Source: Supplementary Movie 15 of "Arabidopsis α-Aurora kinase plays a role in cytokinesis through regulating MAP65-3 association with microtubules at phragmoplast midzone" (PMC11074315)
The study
The authors ask whether α-Aurora kinase has a role in plant cytokinesis, and whether phosphorylation of MAP65-3 matters there. They compare MAP65-3 versions that cannot be phosphorylated (AA) or that mimic phosphorylation (DD) at two serines, S528 and S570.

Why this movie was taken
It is the DD half of an AA/DD pair of live recordings. Living root meristem cells of 5-day-old Arabidopsis thaliana map65-3 mutant seedlings express MAP65-3(DD)-GFP from the MAP65-3 promoter, plus mCherry-TUB6, a tubulin that marks microtubules. Confocal imaging. Three panels show the same field: left, MAP65-3(DD)-GFP in grey; middle, mCherry microtubules in grey; right, merge (GFP green, microtubules red). The printed clock runs from -12:20 to 25:00, apparently min:s, or about 20 s per frame; the zero point is not explained. No scale bar is visible in the frames seen.

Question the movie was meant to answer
Where is the phospho-mimetic MAP65-3 relative to the microtubules as a cell divides, and how do both change over time?

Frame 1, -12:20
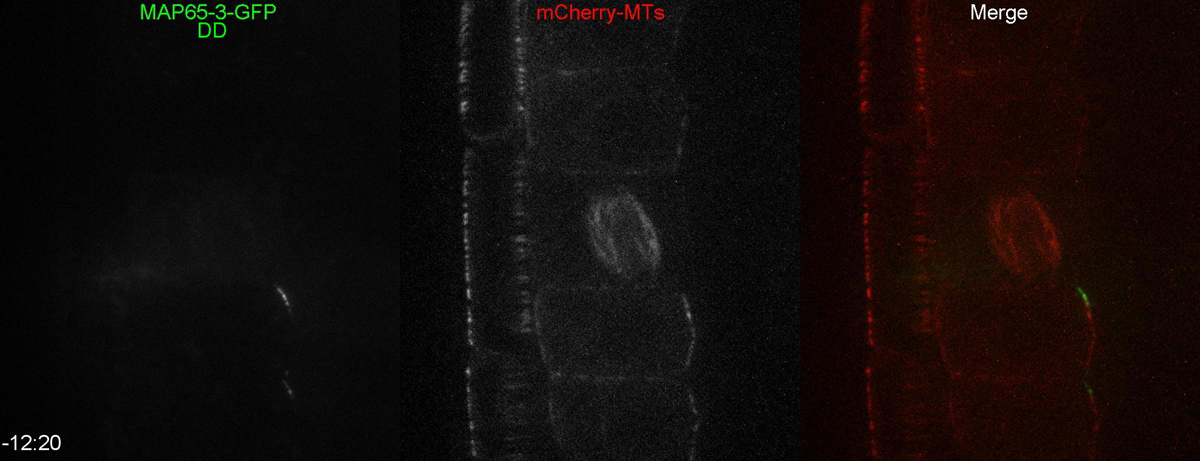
The tissue is a root meristem, where files of cells divide by building a new wall from the inside out. After the spindle separates the chromosomes, two opposing sets of microtubules form the phragmoplast, which guides vesicles to the cell plate and expands toward the parental walls. From other work, MAP65-3 cross-links antiparallel microtubules where the two sets overlap at the phragmoplast midline, and losing it leaves cytokinesis defective. The DD form carries fixed negative charge at S528 and S570, so the test is whether a permanently "phosphorylated-like" cross-linker can still find that overlap and hold it as the phragmoplast forms and expands.

One cell is now in mitosis, probably prometaphase: its microtubules outline a tilted oval with an open centre, and no phragmoplast exists yet. Chromosomes are unlabelled. Neighbouring cells are in interphase, with cortical microtubules cut in cross-section as dots along their side walls. The narrow neighbouring file lies toward the root surface; deeper tissue lies on the opposite side. MAP65-3(DD) fills the mitotic cell as a faint soluble haze bounded by its walls, with only a weak excess along the spindle fibres. Its brightest signal lies in short stretches on the deep-side wall of the cells below, where they meet the next, deeper file. These could be cortical microtubules of either file, or a preprophase band of a deeper cell cut in section; MAP65-3 is known to occupy that band (PMC6421500).

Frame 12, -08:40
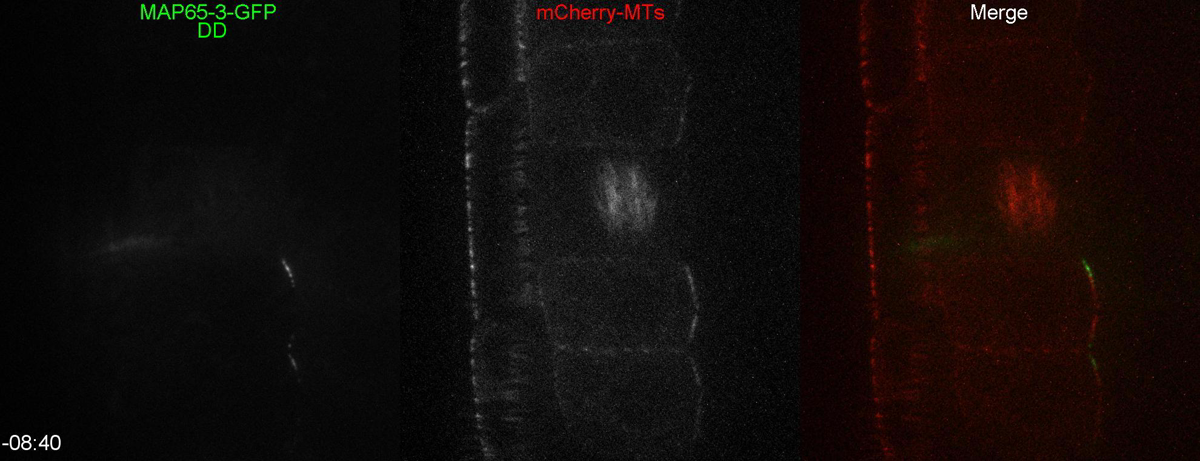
The mitotic cell is consolidating its spindle, probably as chromosomes become attached and aligned. Microtubules that had outlined a fairly open oval now run through its interior as a few thick, parallel bundles, probably kinetochore fibres. Over the same minutes the spindle becomes narrower and shorter, and its axis swings closer to that of the cell file, which should favour a transverse division. No midzone gap has opened, so anaphase is not evident; metaphase is probably being approached.

MAP65-3(DD) still does not visibly concentrate at the spindle equator. Most of it fills the cell as soluble haze, with only a weak excess that follows the microtubule bundles, so a small fraction may already touch spindle microtubules without being held at an overlap zone. The bright stretches on the deep-side wall persist. Separately, the haze toward the narrow neighbouring file has sharpened into a blurred transverse streak without clear matching microtubules. It may be a phragmoplast midline or young cell plate in another cell, mostly out of focus, so focus drift could explain its brightening.

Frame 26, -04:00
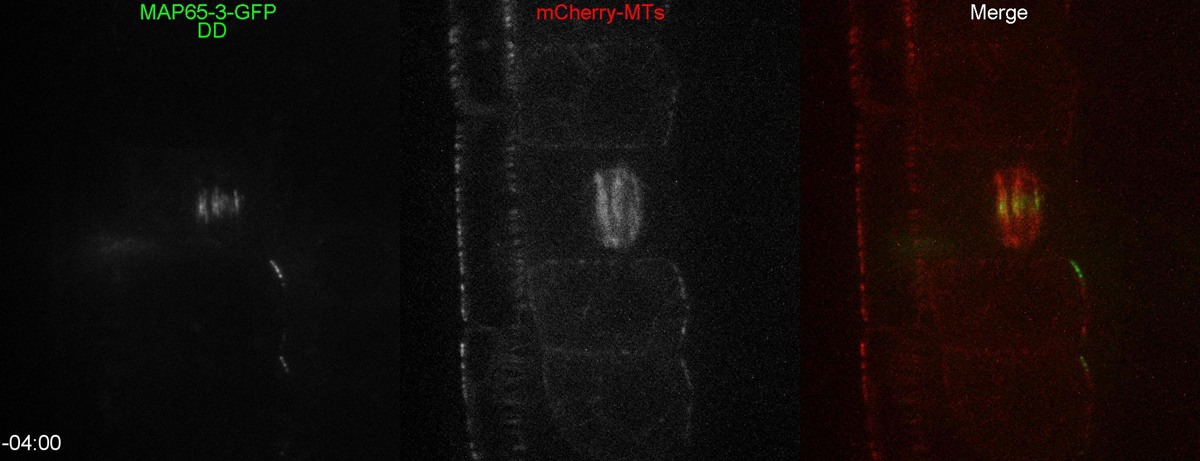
The dividing cell probably passes from metaphase into anaphase, and MAP65-3(DD) switches from weak, mostly diffuse signal to strong binding. It is barely detectable on the spindle at about -05:40, appears as faint stripes by -04:40, and by -04:00 forms bright, short segments on the bundles at the spindle equator, leaving the poles unlabelled. Binding only at mid-bundle fits a protein loading where antiparallel microtubules overlap, so fixed negative charge at S528 and S570 does not prevent this targeting.

The spindle lengthens by roughly a quarter between -06:00 and -04:40, just as the stripes appear, and narrows and aligns with the cell file. Its bundles still run through the equator, so at least some are probably interpolar, not all kinetochore fibres as I suggested. With chromosomes unlabelled, their separation is inferred. The loading within minutes suggests a mitotic switch; falling CDK activity is a candidate, since removing the CDK site of the related MAP65-1 lets it bind the spindle early (PMC6421500).

The streak near the narrow file sharpens by -07:20 into a row of short, bright bars, then disappears in one 20-s step as the dividing cell's blurred spindle sharpens again. It is probably the phragmoplast midzone of another cell at a different depth, brought in and out by a focus change rather than assembled and lost here. The deep-side wall stretches persist.

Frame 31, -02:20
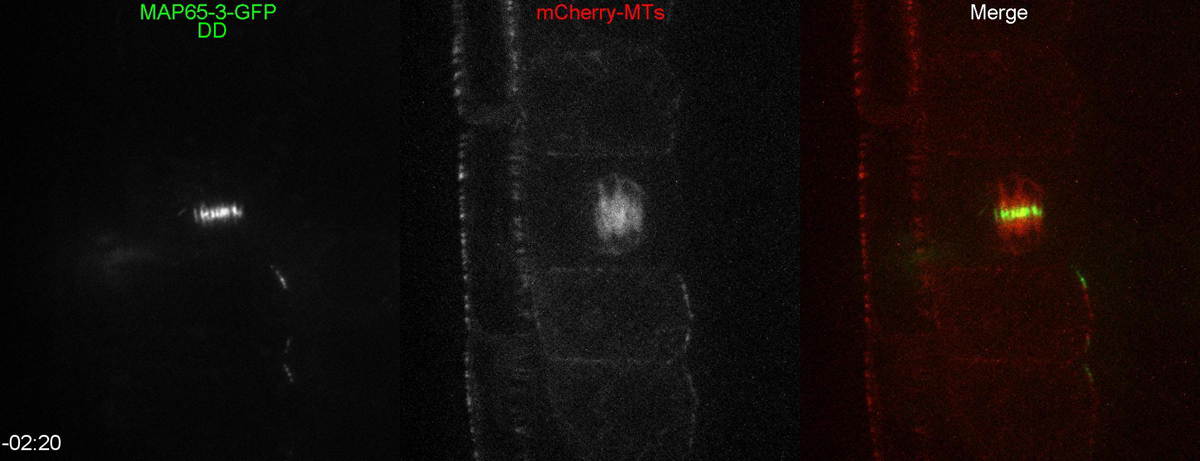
The cell is converting its anaphase spindle midzone into an early phragmoplast, and MAP65-3(DD) is being focused onto the midline. At -04:00 the protein sat on uneven segments stretched along separate bundles; by about -03:00 these have shortened along the spindle axis and lined up across the cell, and by -02:20 they form a bright, narrow, nearly continuous row of short bars. More bundles are evidently labelled, and each overlap is probably shortening as opposing microtubules slide apart or their plus ends are trimmed. The DD charge therefore permits compaction as well as loading.

Meanwhile the microtubules become denser on both sides of this band, while the long polar fibres fade to faint arcs. This suggests that kinetochore fibres are disassembling as new or stabilised microtubules build up in the midzone. Tubulin still runs through the midline without a clear dark gap, and the array has barely widened, so expansion toward the parental walls has not clearly begun.

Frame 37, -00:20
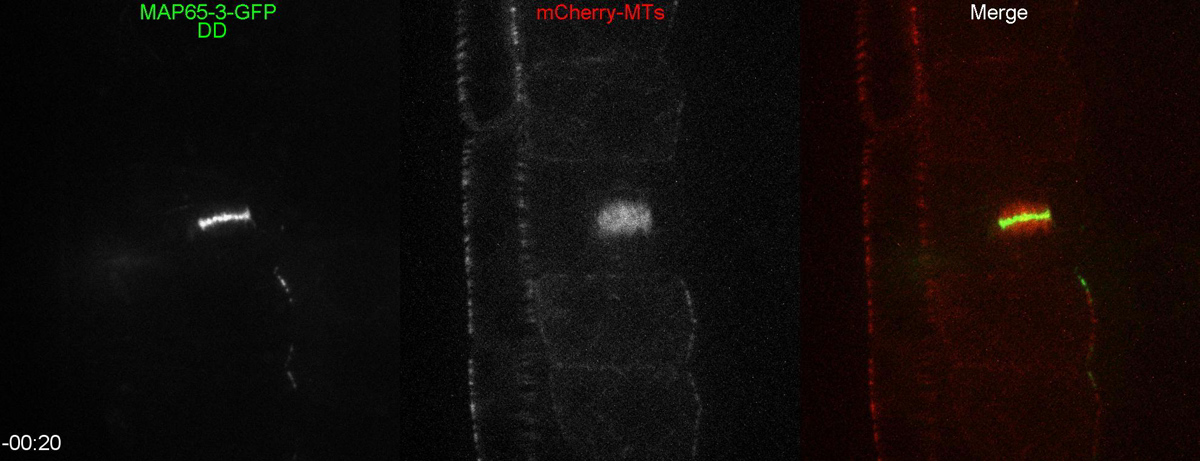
The cell completes the change from spindle remnant to compact phragmoplast and starts to widen it. The polar microtubule arcs vanish by about -01:00, and the array shortens along the division axis to roughly half its length, leaving a dense block of short microtubules. Polar ends are probably depolymerising while microtubules near the midline are stabilised and newly nucleated.

MAP65-3(DD) merges from separate bars into a thin, continuous line by about -01:20, so neighbouring overlaps are now short and in register. This would give vesicles a single plane in which to build the cell plate, though no plate is labelled here. From about -01:40 the line lengthens by roughly a fifth, and DD protein reaches both edges of the widening array, consistent with loading onto new peripheral overlaps. The DD charge has thus not blocked early expansion.

Tubulin still shows no clear midline gap or loss from the centre, and the array remains far from the side walls. The band sits slightly oblique to the file.

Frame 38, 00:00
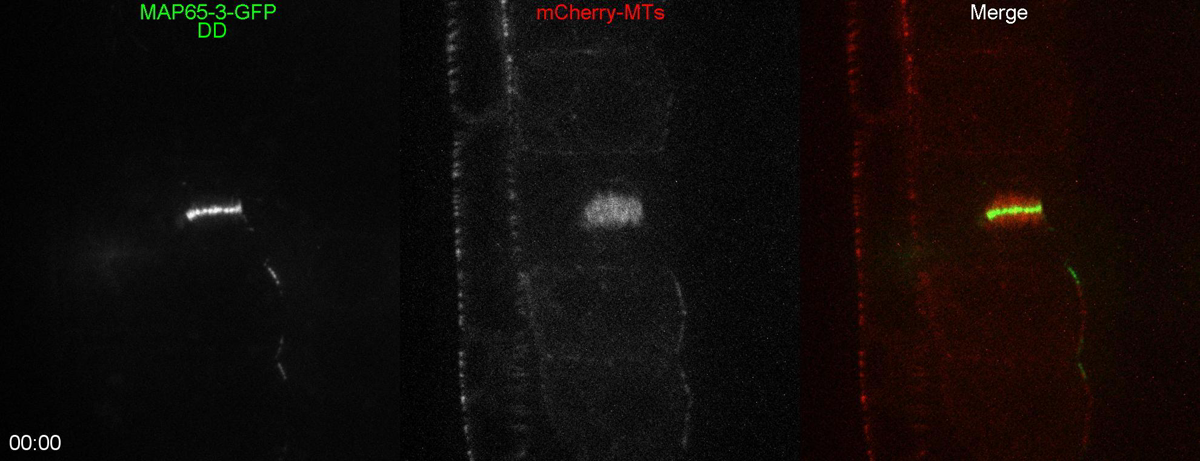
The phragmoplast stays compact and probably keeps widening slowly. MAP65-3(DD) still forms one thin line across its midline, perhaps 5 to 10% longer than 20 s ago. That is close to measurement error for a single step, but it continues the lengthening seen since about -01:40. The line still spans the microtubule array from edge to edge, so any new peripheral overlaps are being occupied by DD protein about as fast as they form.

Microtubules on either side keep about the same length and density, and the centre has not begun to clear. In other plant cells, expansion later combines assembly at the rim with disassembly in the centre; here only the solid, disc-like stage is evident. The clock's zero therefore falls on a compact phragmoplast in early expansion, perhaps the authors' reference point for alignment. The whole tissue shifts together, from root growth or stage drift, so the band's displacement is not movement within the cell.

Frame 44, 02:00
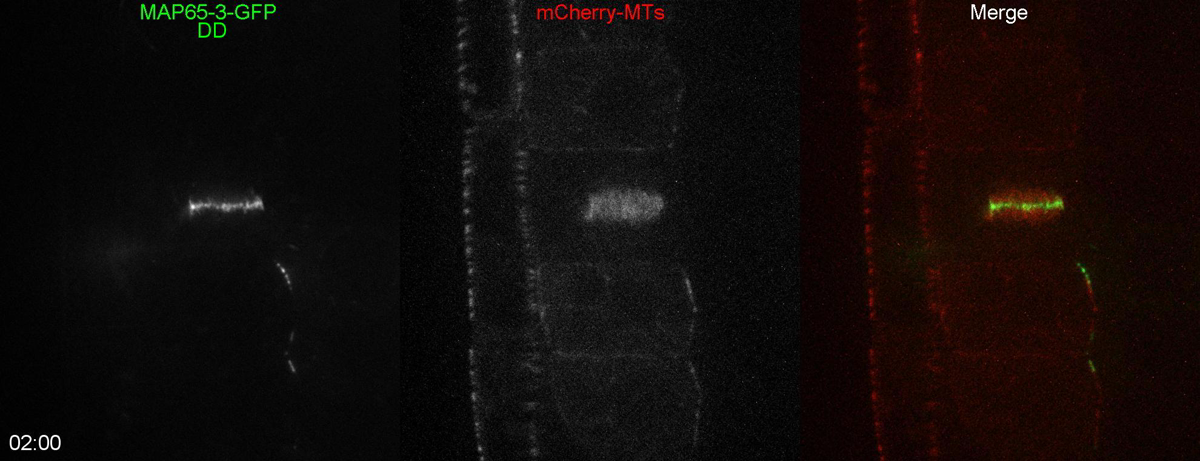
The phragmoplast is now clearly expanding. Over two minutes the MAP65-3(DD) line lengthens by roughly a quarter, mostly between 00:20 and 01:40, and the microtubule array widens with it. Both edges advance relative to the surrounding cells, the deep-side edge about twice as far as the one facing the narrow file. New microtubule overlaps are probably assembling at the rim, and DD protein occupies them without visible delay. This confirms the slow widening suspected at 00:00.

The line also changes from nearly uniform to granular, with small bright flares at both ends and weaker stretches between them by 02:00. Rim overlaps may be newer and less compact, while older central ones begin to lose protein or microtubules; uneven focus could contribute. Tubulin still fills the centre as densely as the edges, so interior clearing is not established.

The midplane tilts slightly more until about 01:00, then levels to nearly transverse. Guidance toward the cortical division site could correct its angle, though that site is unlabelled. The DD stretches on the deep-side wall persist.

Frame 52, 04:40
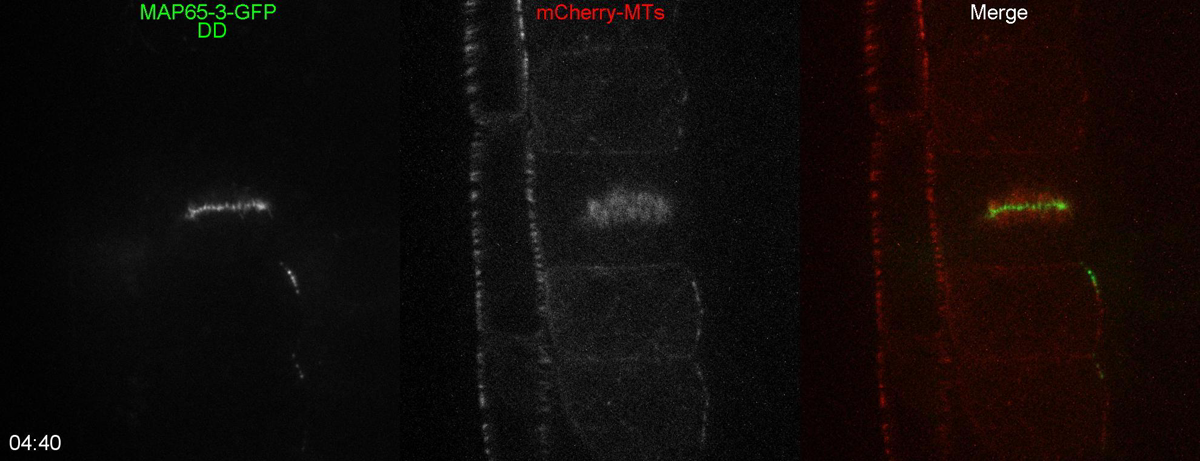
Phragmoplast expansion slows while its microtubules reorganise. The MAP65-3(DD) line lengthens by only about 5% in 2 min 40 s, against roughly a quarter in the previous two minutes, and both ends remain short of the side walls: by about a third of the cell's width on the side facing the narrow file, and about an eighth on the deep side. DD protein still marks the midline out to the rim, so slower growth does not reflect loss of the cross-linker from new overlaps.

The dense microtubule block becomes dimmer and looser, separating into ragged bundles by 04:40, while neighbouring cortical microtubules stay similarly bright. Bleaching alone is therefore unlikely; microtubules are probably being lost or bundled inside the array, although a small focus change could contribute. Centre and rims thin together, so the centre has not cleared and a ring stage is not established.

The midplane tilts again: by about 03:00 the two ends bend in opposite directions, then the whole line slopes through 04:20 and partly levels at 04:40. The levelling I noted at 02:00 was thus temporary, and the plate's angle is probably not yet anchored at the cortex.

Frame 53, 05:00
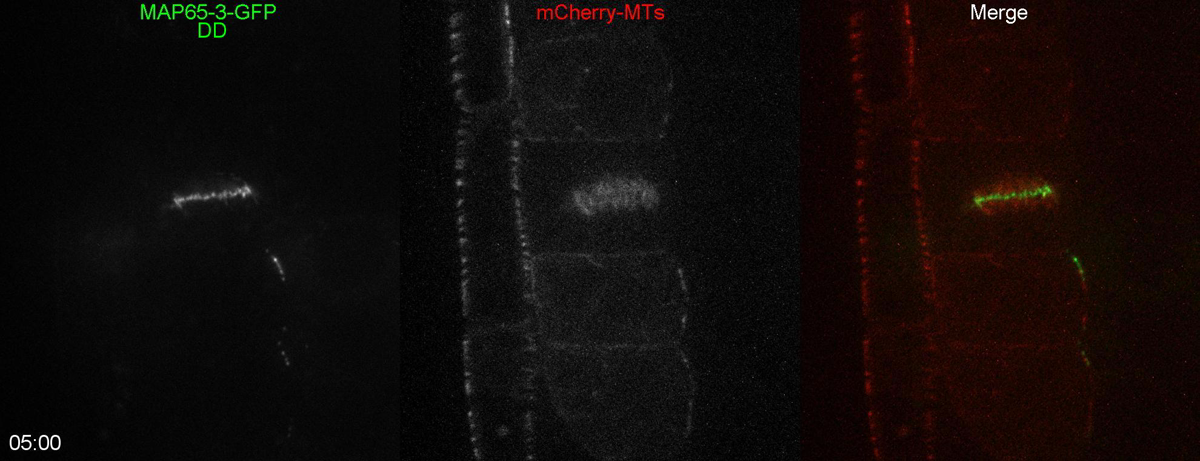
The phragmoplast pauses or widens too slowly to detect over these 20 s, while its midplane tilts again. The MAP65-3(DD) line keeps the same length within error, and its end nearest the neighbouring cell file stays about as far from the side wall, consistent with the slower expansion noted at 04:40. The line straightens from a gentle bend into an even slope of a few degrees more, relative to the cell's end walls. The partial levelling at 04:40 was therefore brief, and the whole disc probably still pivots because its rim has not reached a cortical anchor.

DD protein stays confined to the midline, with small splayed tufts at both ends. These may be rim overlaps that are not yet in register, or a tilted edge seen obliquely. Microtubules still flank the line along its full length as ragged bundles, with no further thinning and no central clearing, so the array remains at a solid-disc stage.

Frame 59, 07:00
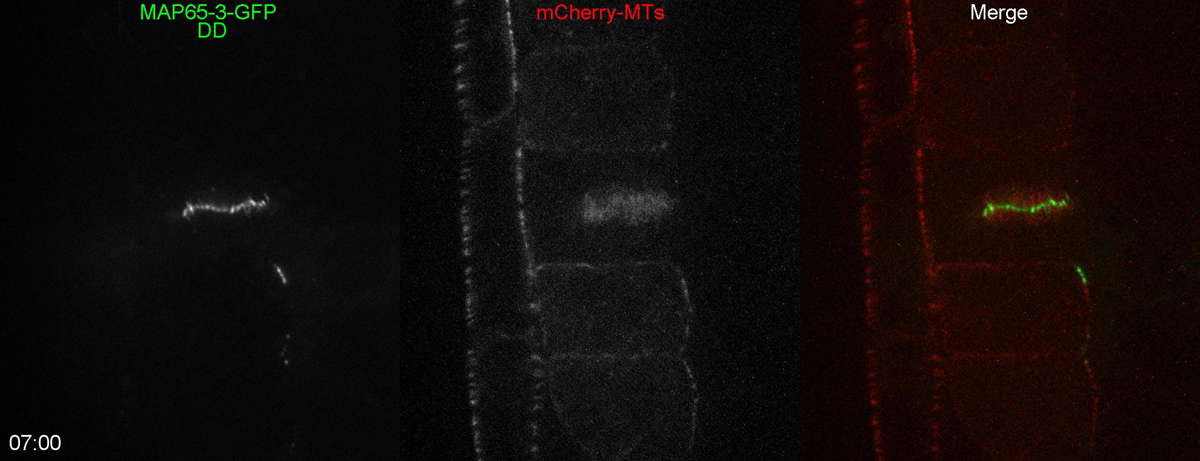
The phragmoplast shifts toward the deep side of the cell more than it widens. The deep-side end of the MAP65-3(DD) line advances by about a tenth of the line's length relative to the cells below, but the end facing the narrow file draws back from its wall by nearly as much, so the end-to-end span grows by less than 5%. The disc is therefore probably sliding or turning within the cell as its leading edge grows; a change of section through a tilted disc could contribute. The deep-side rim now lies close to where that side wall should be, judging from the cells above and below.

At this leading end, DD protein forms short oblique bars from about 05:40, and a faint separate patch appears just ahead of the rim at 06:00. By 07:00 the line reaches that point. Peripheral microtubules probably form overlaps loosely, bind DD protein at once, and are then drawn into the midplane, supporting the immature-overlap reading of the tufts.

The even slope at 05:00 becomes a flat, slightly sagging middle with an upturned deep-side end, so the disc is bending as well as pivoting, perhaps because its edge is being guided separately. Microtubules still fill the centre.

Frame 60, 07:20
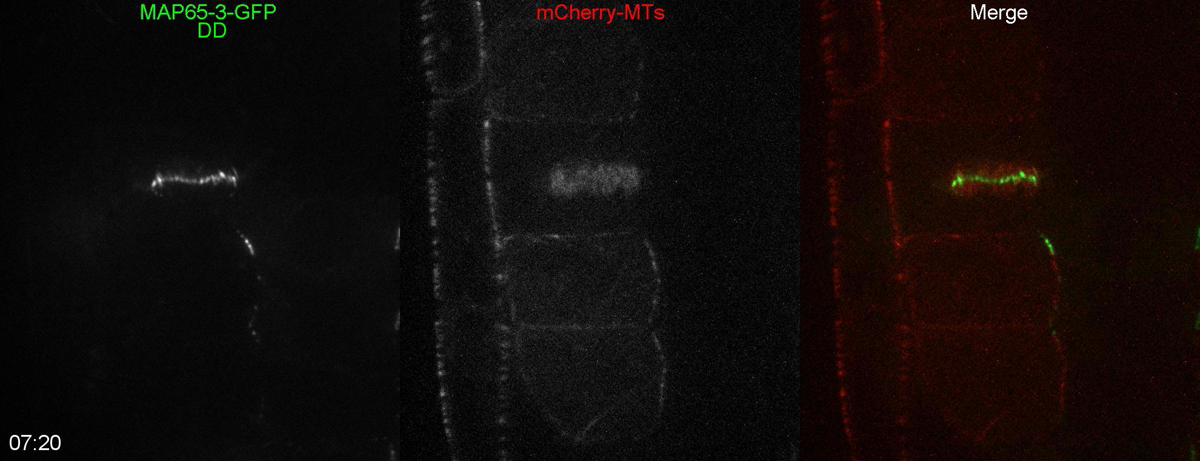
The phragmoplast holds its width over these 20 s while its deep-side rim rearranges. The MAP65-3(DD) line is the same length within error, and its other end stays equally far from the wall shared with the narrow file, so the asymmetric shift seen up to 07:00 has paused or is too slow to detect in one step. At the deep-side end, the upturned tip levels and DD protein now forms a short bar across the midplane, roughly parallel to the division axis. That orientation fits a rim overlap still long along its microtubules and not yet trimmed like the central ones, though a slight focus change could contribute. Microtubules still flank the midline along its full length, so the centre has not cleared.

The whole tissue shifts together, and this brings the far walls of the deeper file into view. There, DD protein forms stretches at the same levels as those on the near wall, in cells that hold DD haze around a round, dark nucleus. Paired patches on opposite walls beside a nucleus are what a preprophase band looks like in section, so the bright "cortical stretches" probably belong to deeper cells preparing to divide rather than to the interphase cells below. Tubulin in those cells is too weak to confirm it.

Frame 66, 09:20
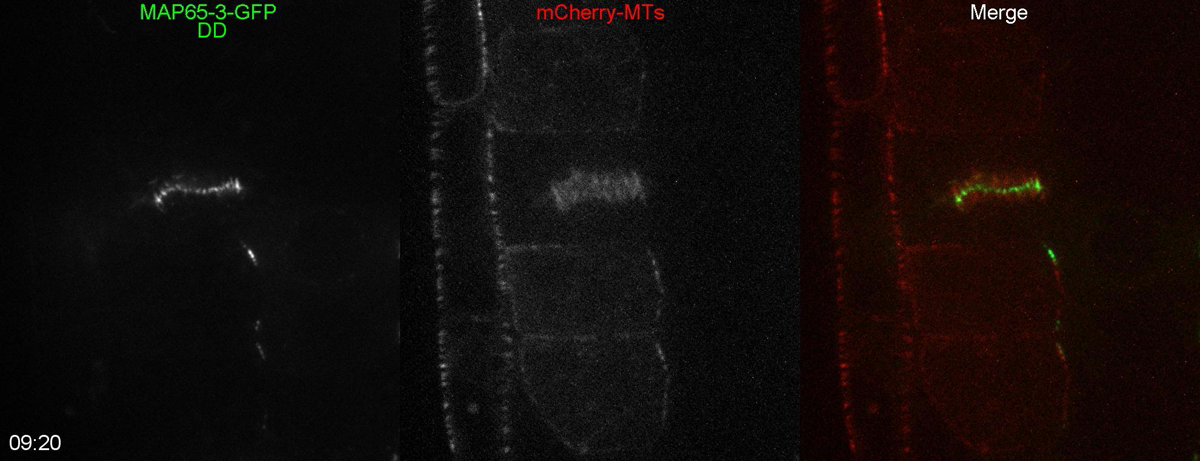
The phragmoplast stops widening across this plane and instead warps at its surface-side edge, the one facing the narrow file. From about 08:00 this end of the MAP65-3(DD) line bends toward the cells below, and by 08:40 the midline forms a shallow S that persists to 09:20. End to end, the line is unchanged within error, and its surface-side rim gets no closer to the shared wall. Microtubules bend with the line and flank it throughout, so the overlap zone itself is being displaced and DD protein stays with it.

One side of the disc is therefore probably being pulled or guided separately, or the flexible young plate is buckling; which, these frames cannot say. Faint DD haze beside the bent half may be a tilted part of the disc seen out of focus, so growth out of this plane could be missed.

The deep-side end stays comparatively steady near its presumed wall, though attachment is not shown. Microtubules look more like separate bundles by 09:20, but the centre has still not cleared.

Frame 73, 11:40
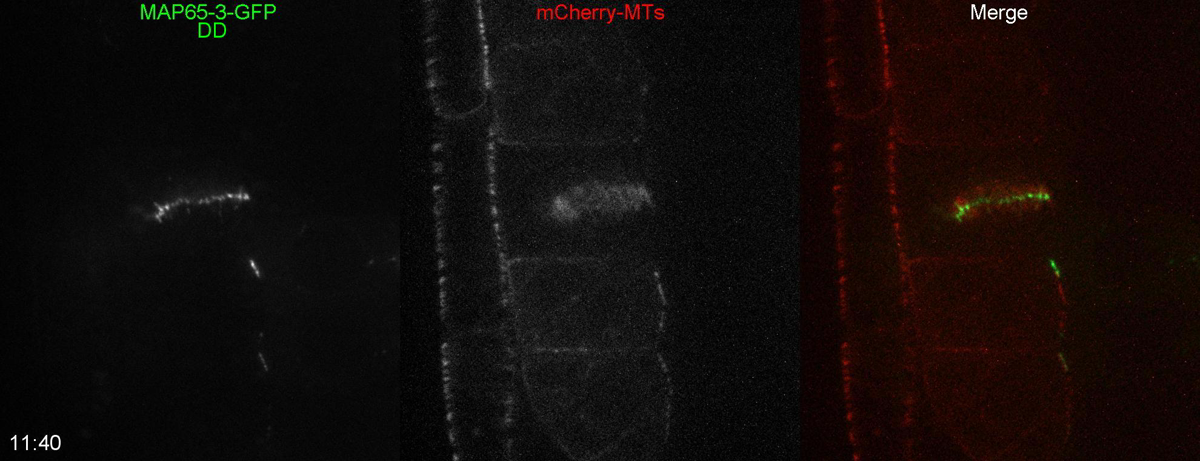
The phragmoplast resumes slow growth while its warped midplane relaxes and its centre starts to thin. The MAP65-3(DD) line lengthens by roughly 10%, gradually and mostly by 11:00, and little more after that. The two ends share the gain: the deep-side end closes almost all of its remaining gap, and the surface-side end creeps outward as its bars splay. The stop noted at 09:20 was thus a pause.

At the deep-side end, DD bars crossing the midplane recur, then flatten into the thin line by 11:40, supporting the idea that loose new overlaps are shortened into register. The shallow S opens into a gentle arc, so that distortion was reversible, as expected of a flexible plate. The surface-side end remains bent toward the cells below, with splayed DD bars and a denser tuft of microtubules.

Between the ends, tubulin falls to about two-thirds of rim level by 10:40 while the surface-side rim keeps its brightness, and DD protein weakens there too. Selective loss inside a steady rim is hard to explain by defocus or bleaching alone, so central disassembly has probably begun, although the centre is far from clear.

